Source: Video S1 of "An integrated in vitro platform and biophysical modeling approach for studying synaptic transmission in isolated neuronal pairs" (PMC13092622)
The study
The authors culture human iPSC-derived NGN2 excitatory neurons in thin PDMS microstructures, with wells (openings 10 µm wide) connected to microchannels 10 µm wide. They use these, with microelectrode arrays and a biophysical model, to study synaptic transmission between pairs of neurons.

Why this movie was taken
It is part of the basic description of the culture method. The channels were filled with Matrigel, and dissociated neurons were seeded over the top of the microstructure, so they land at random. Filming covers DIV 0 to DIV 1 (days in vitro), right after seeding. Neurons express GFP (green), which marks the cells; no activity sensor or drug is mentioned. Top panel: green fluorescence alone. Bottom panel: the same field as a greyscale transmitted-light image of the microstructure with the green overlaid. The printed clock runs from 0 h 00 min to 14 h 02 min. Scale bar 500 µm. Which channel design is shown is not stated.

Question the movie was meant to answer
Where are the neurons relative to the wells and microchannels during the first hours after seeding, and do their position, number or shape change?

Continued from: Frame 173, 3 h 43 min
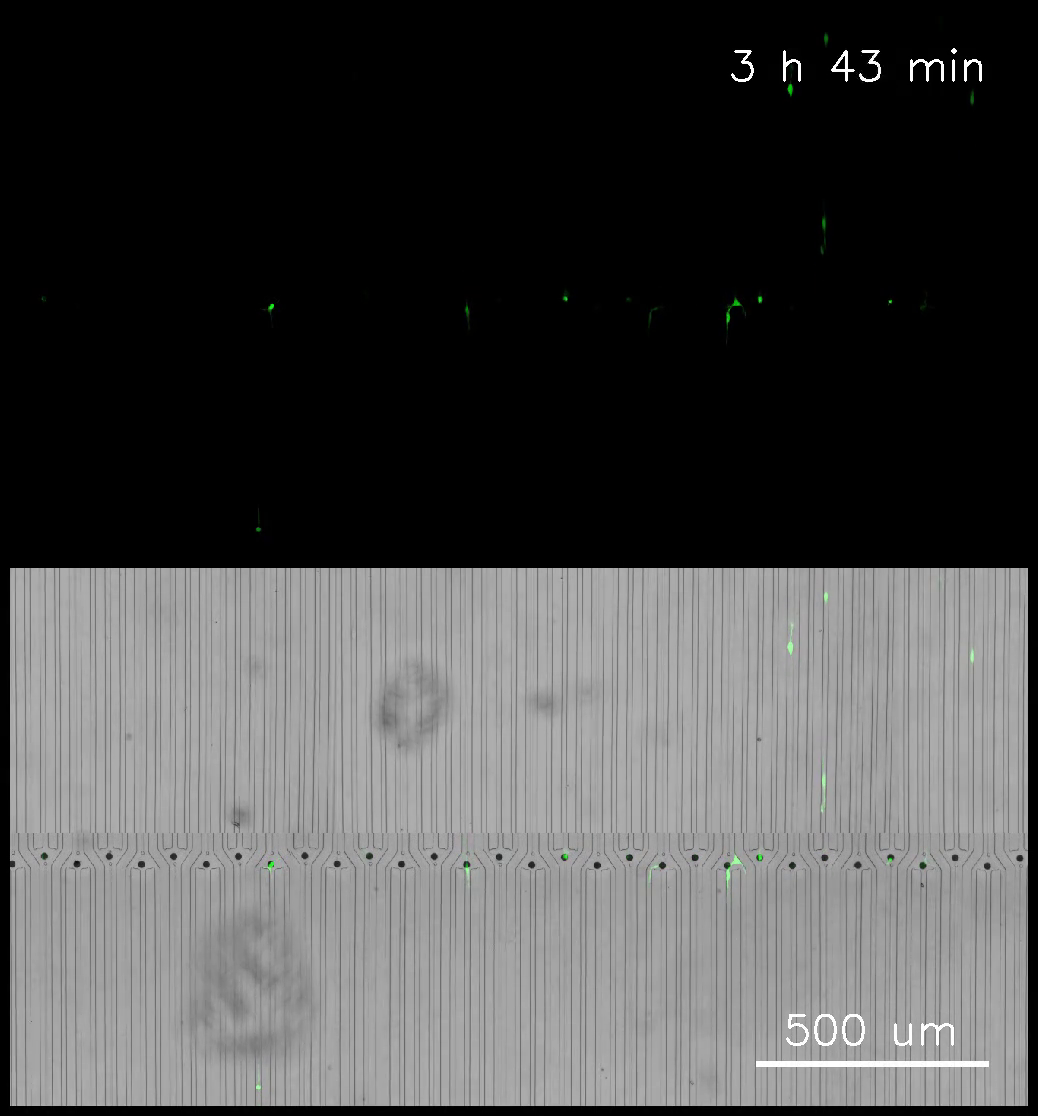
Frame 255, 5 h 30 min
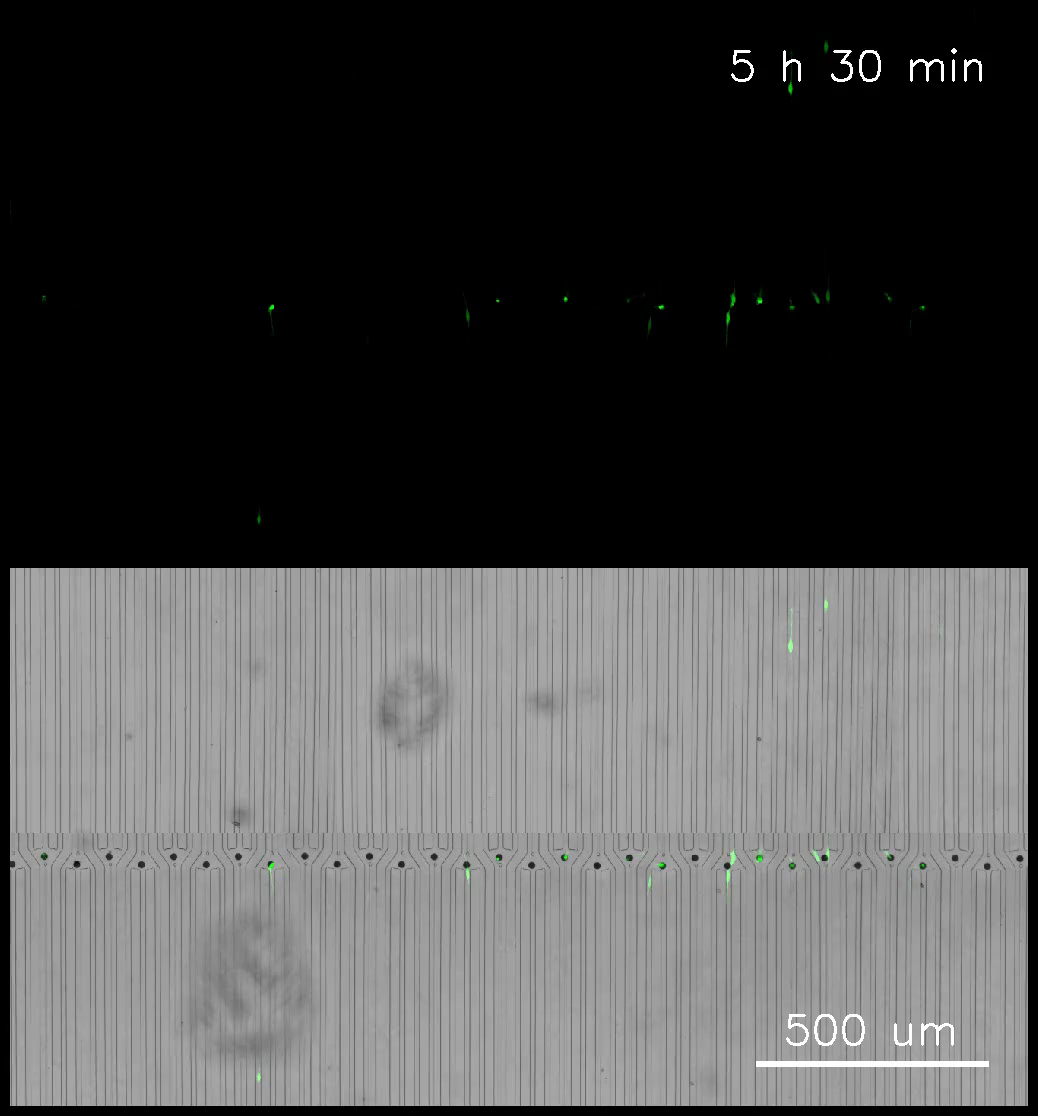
The neurons keep re-exploring the structure, and the wells are turning into crossing points as well as entry points. The joined pair travels back to its well at nearly 3 µm per minute and comes apart there from about 4 h 35 min. The brighter, more compact cell passes right through the well region, pauses in the opposite channel mouth until about 5 h 18 min, then comes back, while the dimmer one stops short of the opening. They end as two separate bodies in neighbouring channel mouths of that well. This shows two cells separating rather than one swollen process. The divided channel mouth probably lets each leading process choose its own branch.

One distant neuron runs outward at roughly 2–3 µm per minute without an obvious stall and leaves the field. Another keeps its soma fixed while its outward process gains about 30 µm, so the reversal I expected has not followed: process growth need not pull the soma.

Elsewhere, a neuron beside a well loses its side branch, and GFP cells appear in several previously unmarked wells, probably arriving from above.

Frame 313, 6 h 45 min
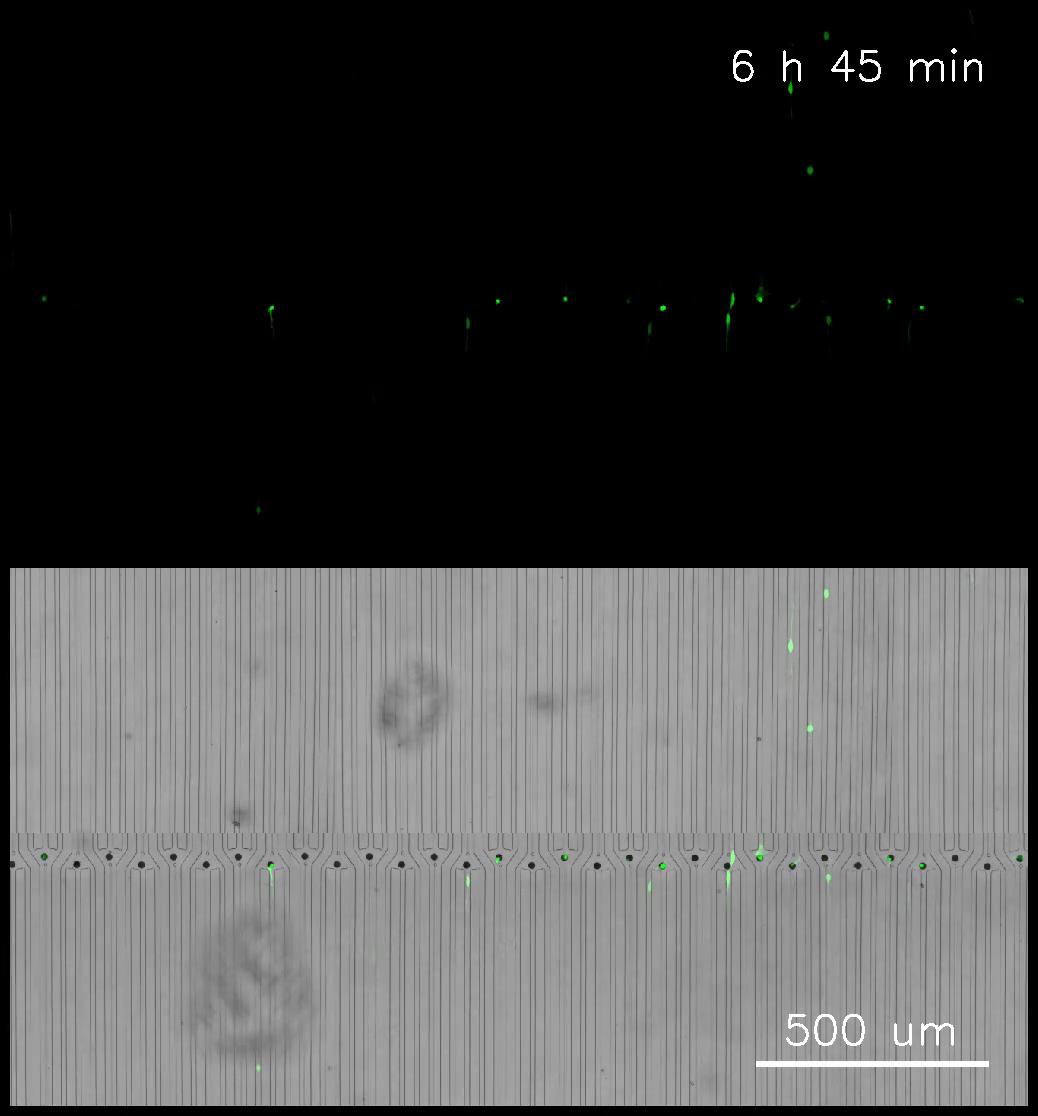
The joined pair has now split: its two bright bodies leave the shared well in opposite directions. The brighter cell, the one that had crossed the well and come back, runs about 270 µm out along its channel, at about 2.5 µm per minute for the first 40 minutes and then at 6–7 µm per minute before stopping abruptly. That outpaces earlier bursts and is very fast for neuronal migration, where single steps of neocortical neurons average about 2 µm per minute [PMC2440755]. The cell keeps a short tapered front throughout the run and rounds up only as it stops, so it is polarized while it moves, which fits active migration; weak adhesion or local flow may still help. Its partner crosses the well into the opposite channel, about 50 µm away, so contact did not hold them together.

Slower neurons behave differently. Two distant cells shift only about 20 µm, while the one with the long outward process keeps its soma fixed and sends a thin process back toward the wells. It is probably stabilizing as bipolar rather than reversing. A neuron in a well pushes GFP-filled protrusions into a channel mouth, and GFP appears in another previously unmarked well, probably a cell arriving from above.

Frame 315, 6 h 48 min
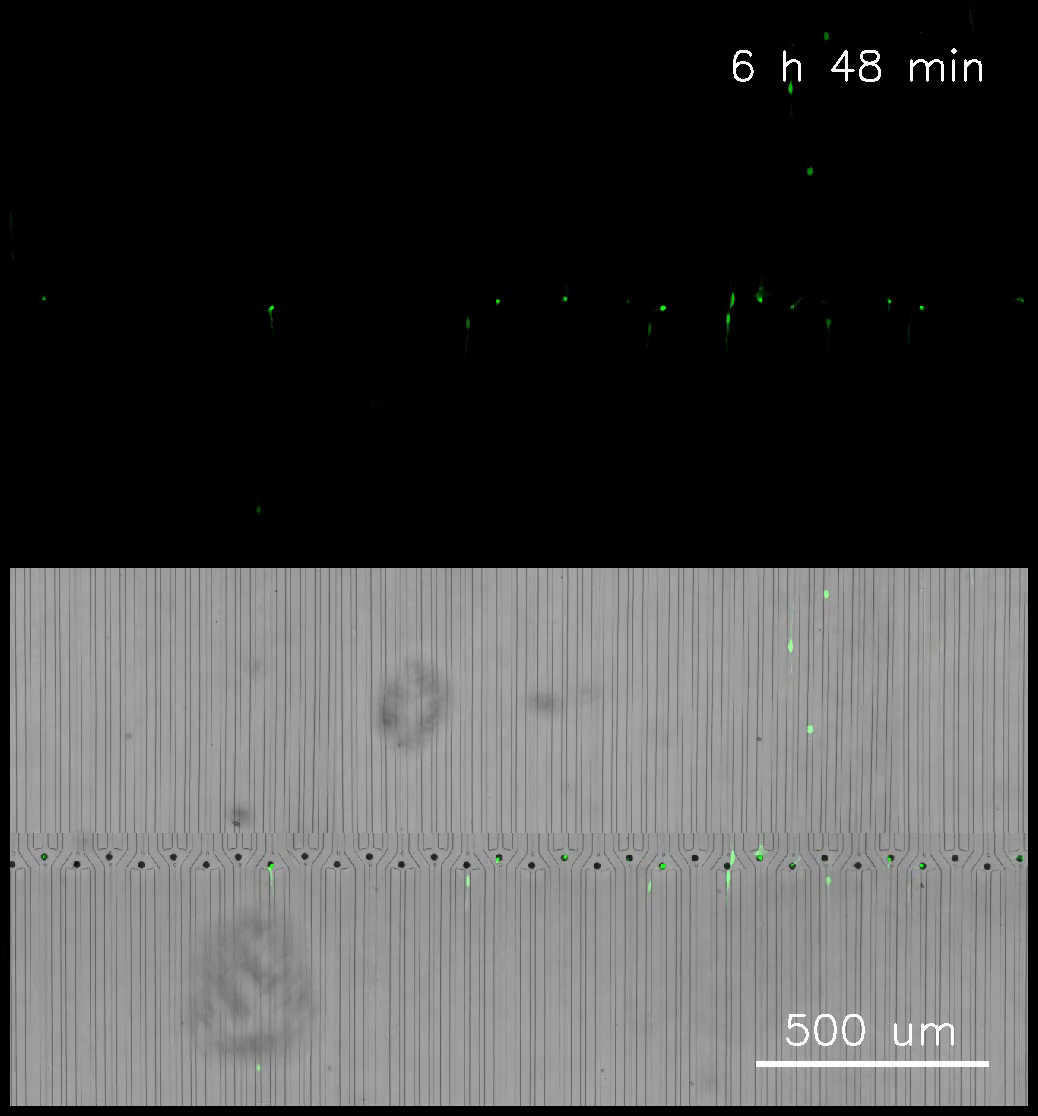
The divided pair has changed tempo. The neuron that had run about 270 µm out has now essentially stopped, its compact soma shifting no more than a micrometre or two with no clear process. Its partner keeps moving away from the shared well in the opposite channel, its soma about 7 µm farther out, or roughly 2 µm per minute. That pace matches the earlier bursts and fits ordinary active migration, whereas the runner's abrupt halt fits either a cell re-gripping the Matrigel or the end of a brief local push. Neighbouring cells moving independently again argue against flow along the whole structure.

The distant neuron with processes at both ends keeps its soma fixed and both processes in place, consistent with the bipolar stabilization suggested before, though three minutes is a weak test. The other neurons, including the one with protrusions in a channel mouth, show no measurable advance, so most cells at the wells are pausing or anchored at this moment.

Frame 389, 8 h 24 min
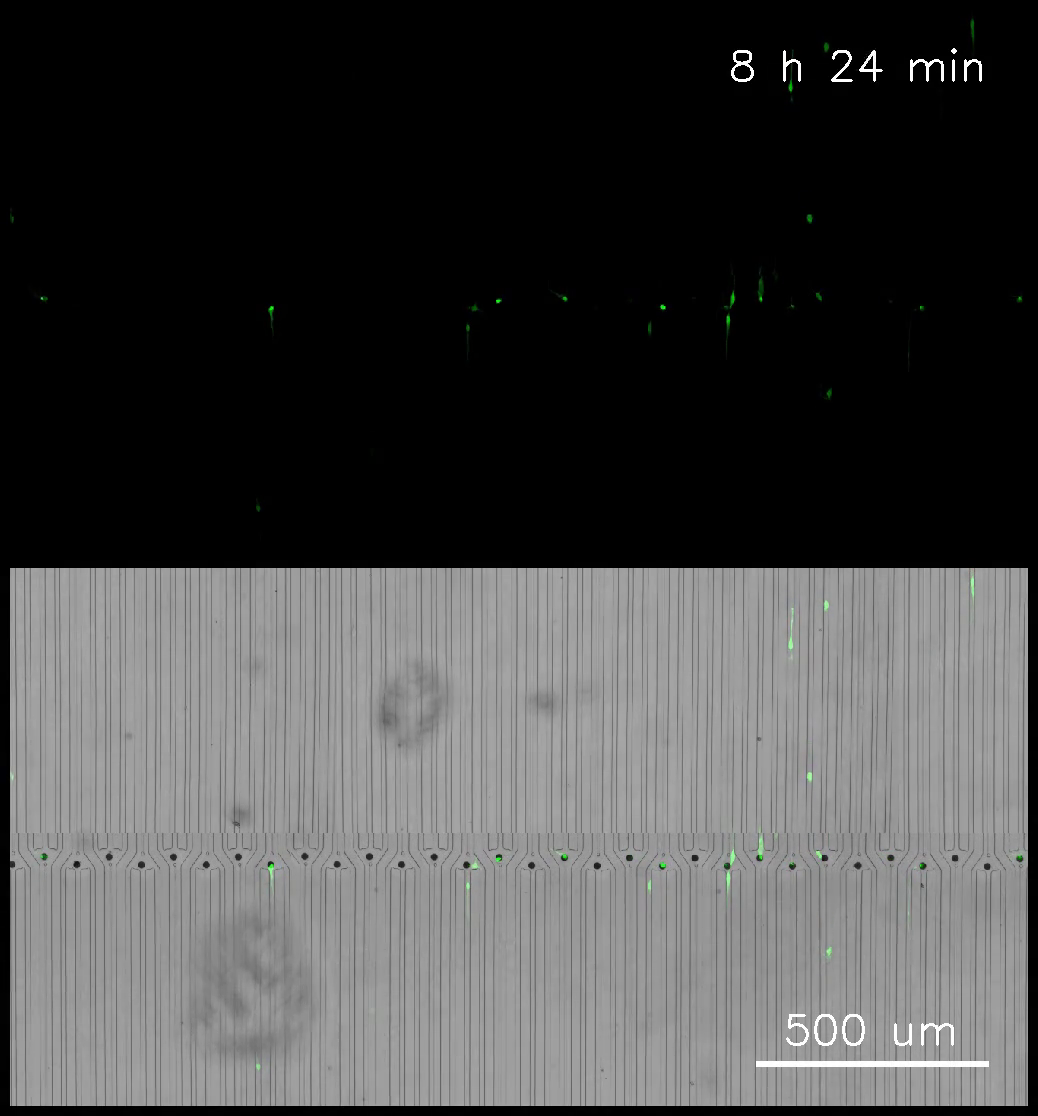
The separated pair shows that compact shape and a long halt do not mean a neuron has settled. The runner holds still for about an hour and a quarter, then reverses and returns roughly 100 µm toward the wells, most of it in the last 16 minutes at about 5 µm per minute. With no clear leading process this time, it may be using weakly adhesive, contractility-driven motility, which confinement can trigger in embryonic progenitor cells [PMC4328143]; a local push remains possible. Its partner instead migrates steadily outward, about 150 µm in total, peaking near 2 µm per minute and slowing to below 1. Meanwhile another GFP cell appears in what looks like the well they shared, and moves into a channel mouth.

The distant bipolar neuron keeps its soma fixed, but its well-facing process vanishes and returns only as a short stub, while the outward one grows longer, then pulls back about 25 µm and brightens, weakening my stabilization idea. The neuron with several protrusions now extends mainly into one channel, probably because the walls favour one leading process. Another GFP cell brightens in a well within about half an hour, while a different well loses its GFP. A neuron also enters at a channel's far end behind its process, possibly the one that left earlier.

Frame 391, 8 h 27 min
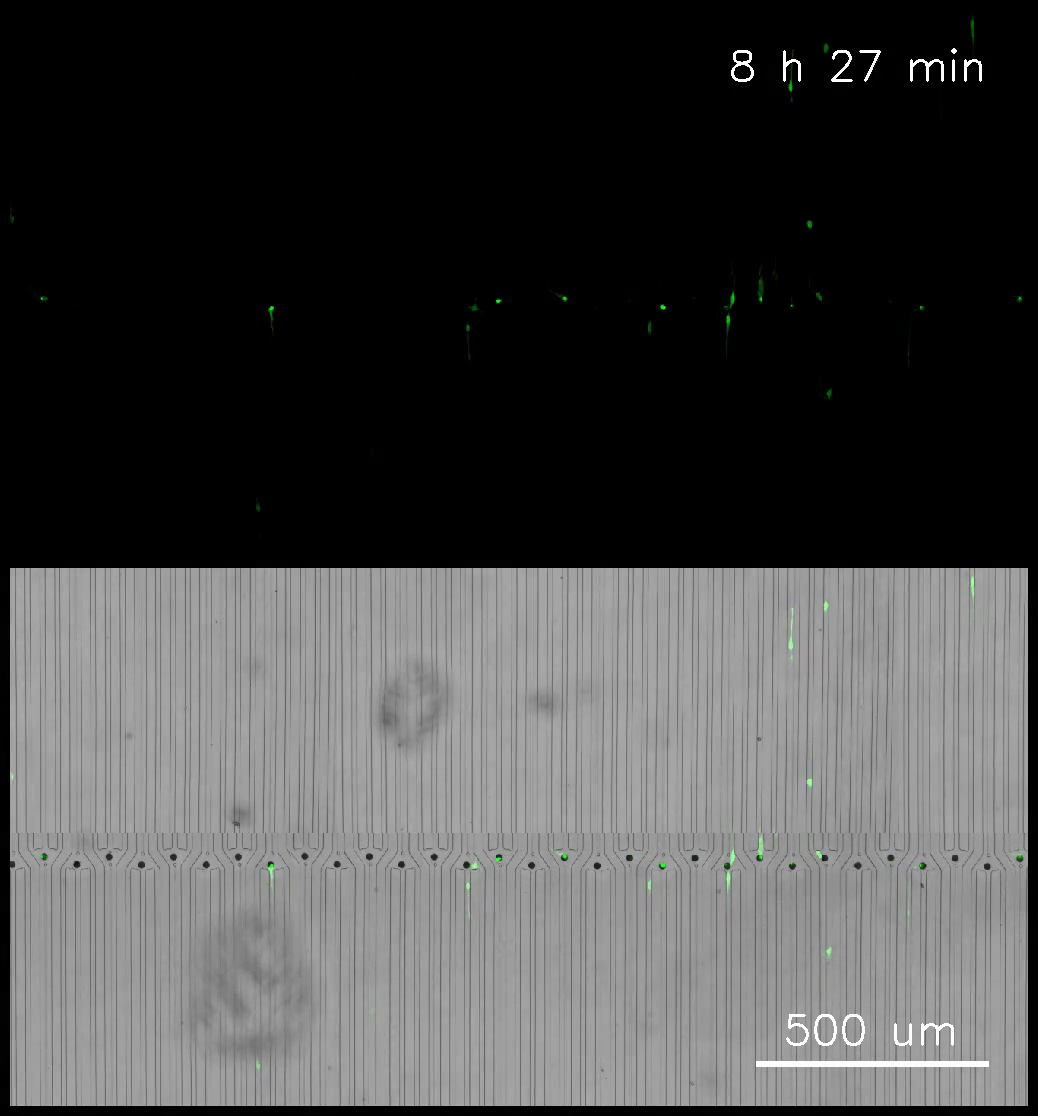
The runner of the divided pair is still travelling back toward the wells. Its compact GFP-filled soma moves about 14 µm in three minutes, close to 5 µm per minute, matching the fast phase of its return and leaving it roughly 160 µm from the wells. Because it keeps this speed and direction, the reversal is more than a brief jerk. With still no visible leading process, classic nucleokinesis along an anchored process remains a poor fit. Cortical actomyosin contraction and pushing against the channel walls would be a plausible motor, but a very thin process or flow confined to this channel could also explain it.

Its former partner, which had been slowing, shows no measurable advance, and the neurons at the wells hold their somata and main processes in place. The distant bipolar neuron also stays put, with no convincing further change in either process. Fast motility is therefore limited to one cell here, which again argues against flow through the whole structure.

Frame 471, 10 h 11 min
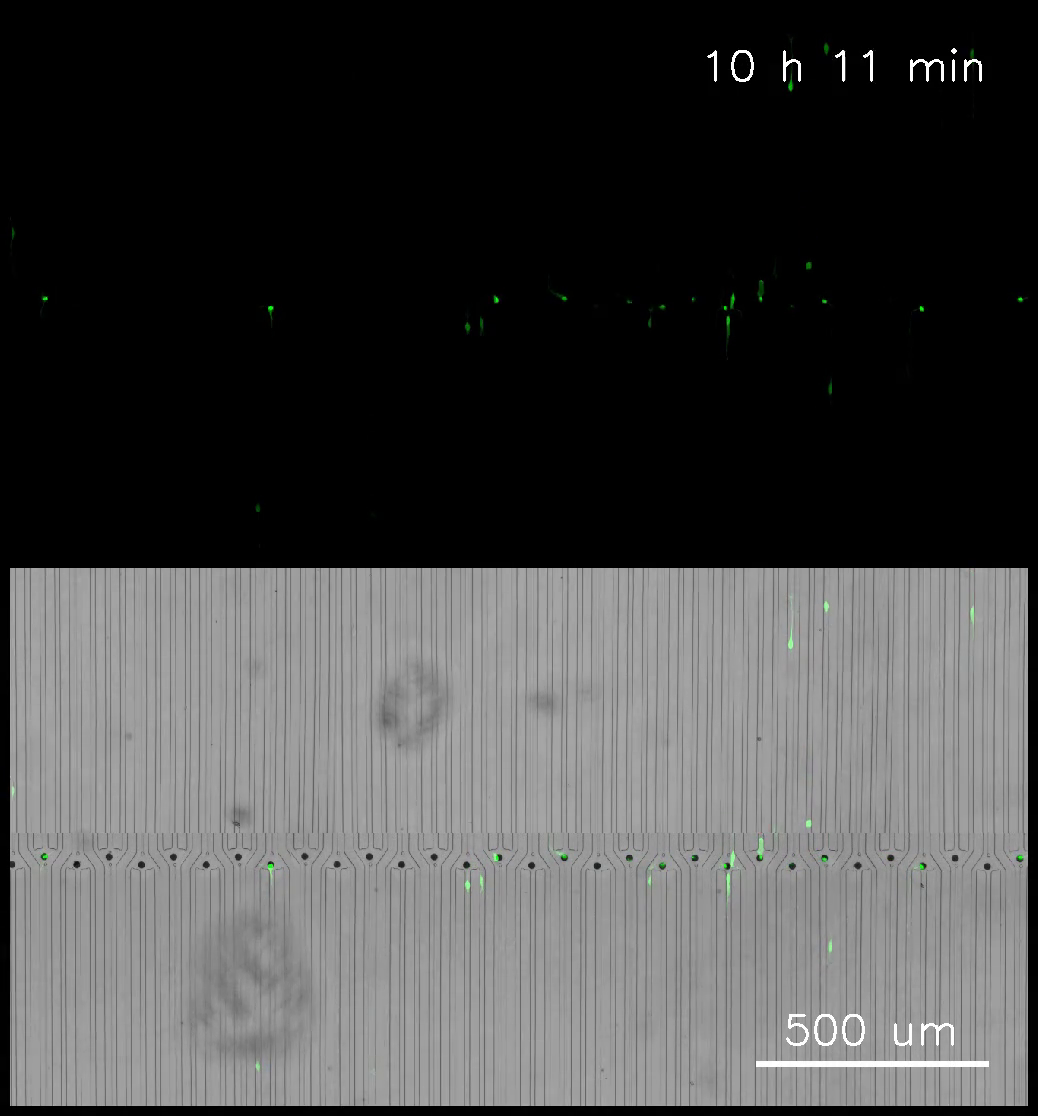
The runner of the divided pair ends its fast return inside its straight channel, about 60 µm before the channel bends into the well junction. Its soma covers about 75 µm in 18 minutes, slows, then holds for over an hour. The walls still run straight on both sides there, so loss of confinement does not explain the stop; the cell may have re-adhered or its contractility may have dropped. Its former partner stops moving outward and settles about 10 µm back toward the wells, looking more spindle-shaped.

The neuron entering from the far end instead advances steadily, about 60 µm at 0.6 µm per minute, so these neurons probably use more than one mode of motility.

Exploration is also being withdrawn. One neuron draws in its long thin process at about 3 µm per minute, its GFP collecting in a bead that moves back to the soma. A thin neurite from a well-resident neuron withdraws some 90 µm by 8 h 50 min, then regrows about 100 µm along the same channel. The cell in the shared well retreats from the channel mouth, and the distant bipolar neuron loses its well-facing process, so I drop the stabilization idea. Another GFP body leaves a well mouth and appears in the neighbouring channel. GFP returns in two wells where it had shown and faded earlier, so cells may be moving in and out of view there rather than newly arriving.

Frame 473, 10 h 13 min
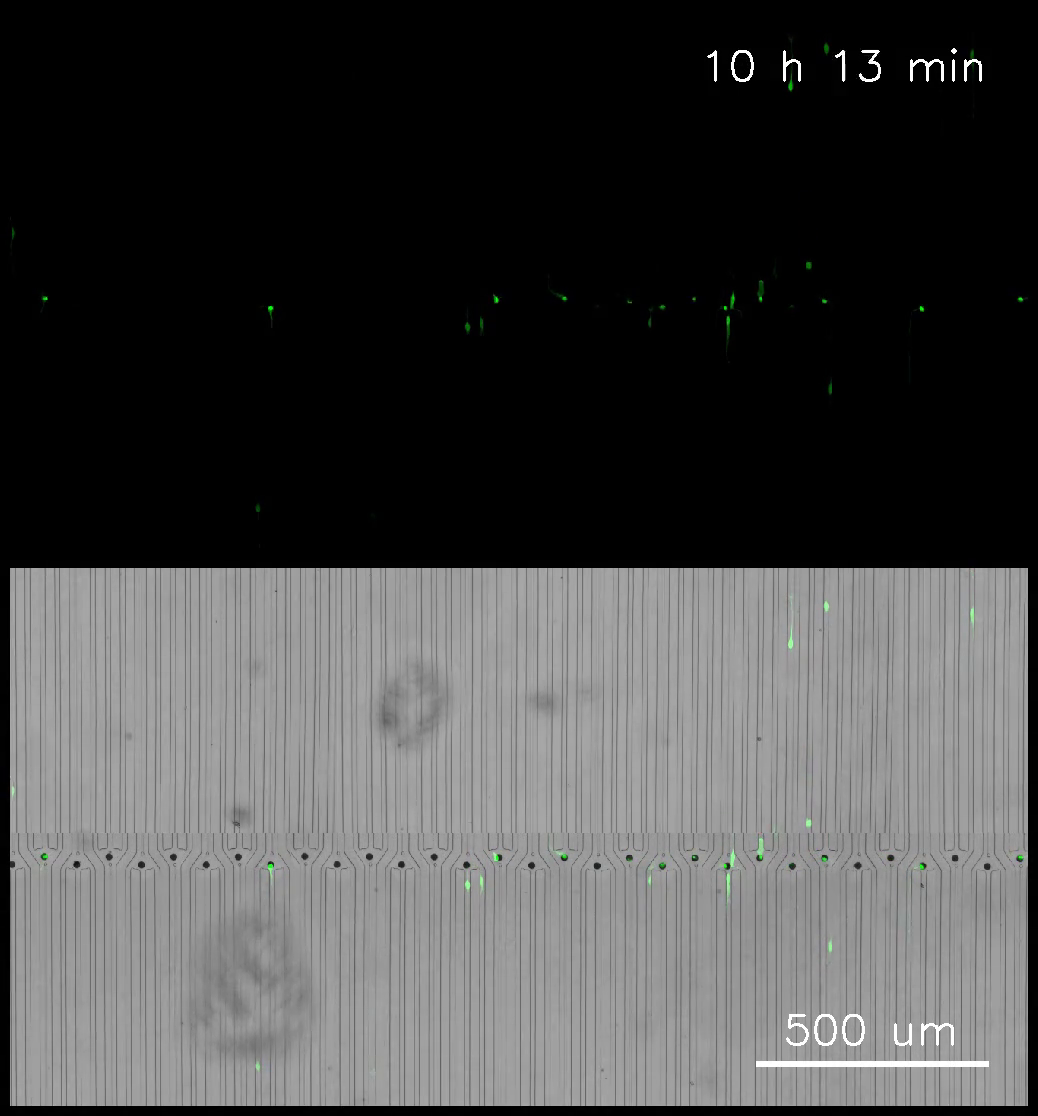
The neurons are holding position over these two minutes, so the quiet phase continues. The runner's compact soma stays in its straight channel short of the well junction, its former partner stays put with the same spindle shape, and the cells in and around the wells keep their main processes. Two minutes would be enough to reveal another run at 5 µm per minute, but not the 0.6 µm per minute creep of the neuron that entered from the far end, so slow migration could still be under way.

The one possible change is in the thin neurite that leaves an occupied well and has been regrowing along the next channel. It was faint and broken a moment ago; now it can be followed almost continuously over roughly 150 µm, back to the neuron in that well. No growth cone advances that far in two minutes, so this is the same shaft rising just above the detection limit, not new growth. It also means some processes reach farther than the bright GFP suggests, so "no visible process" need not mean none.

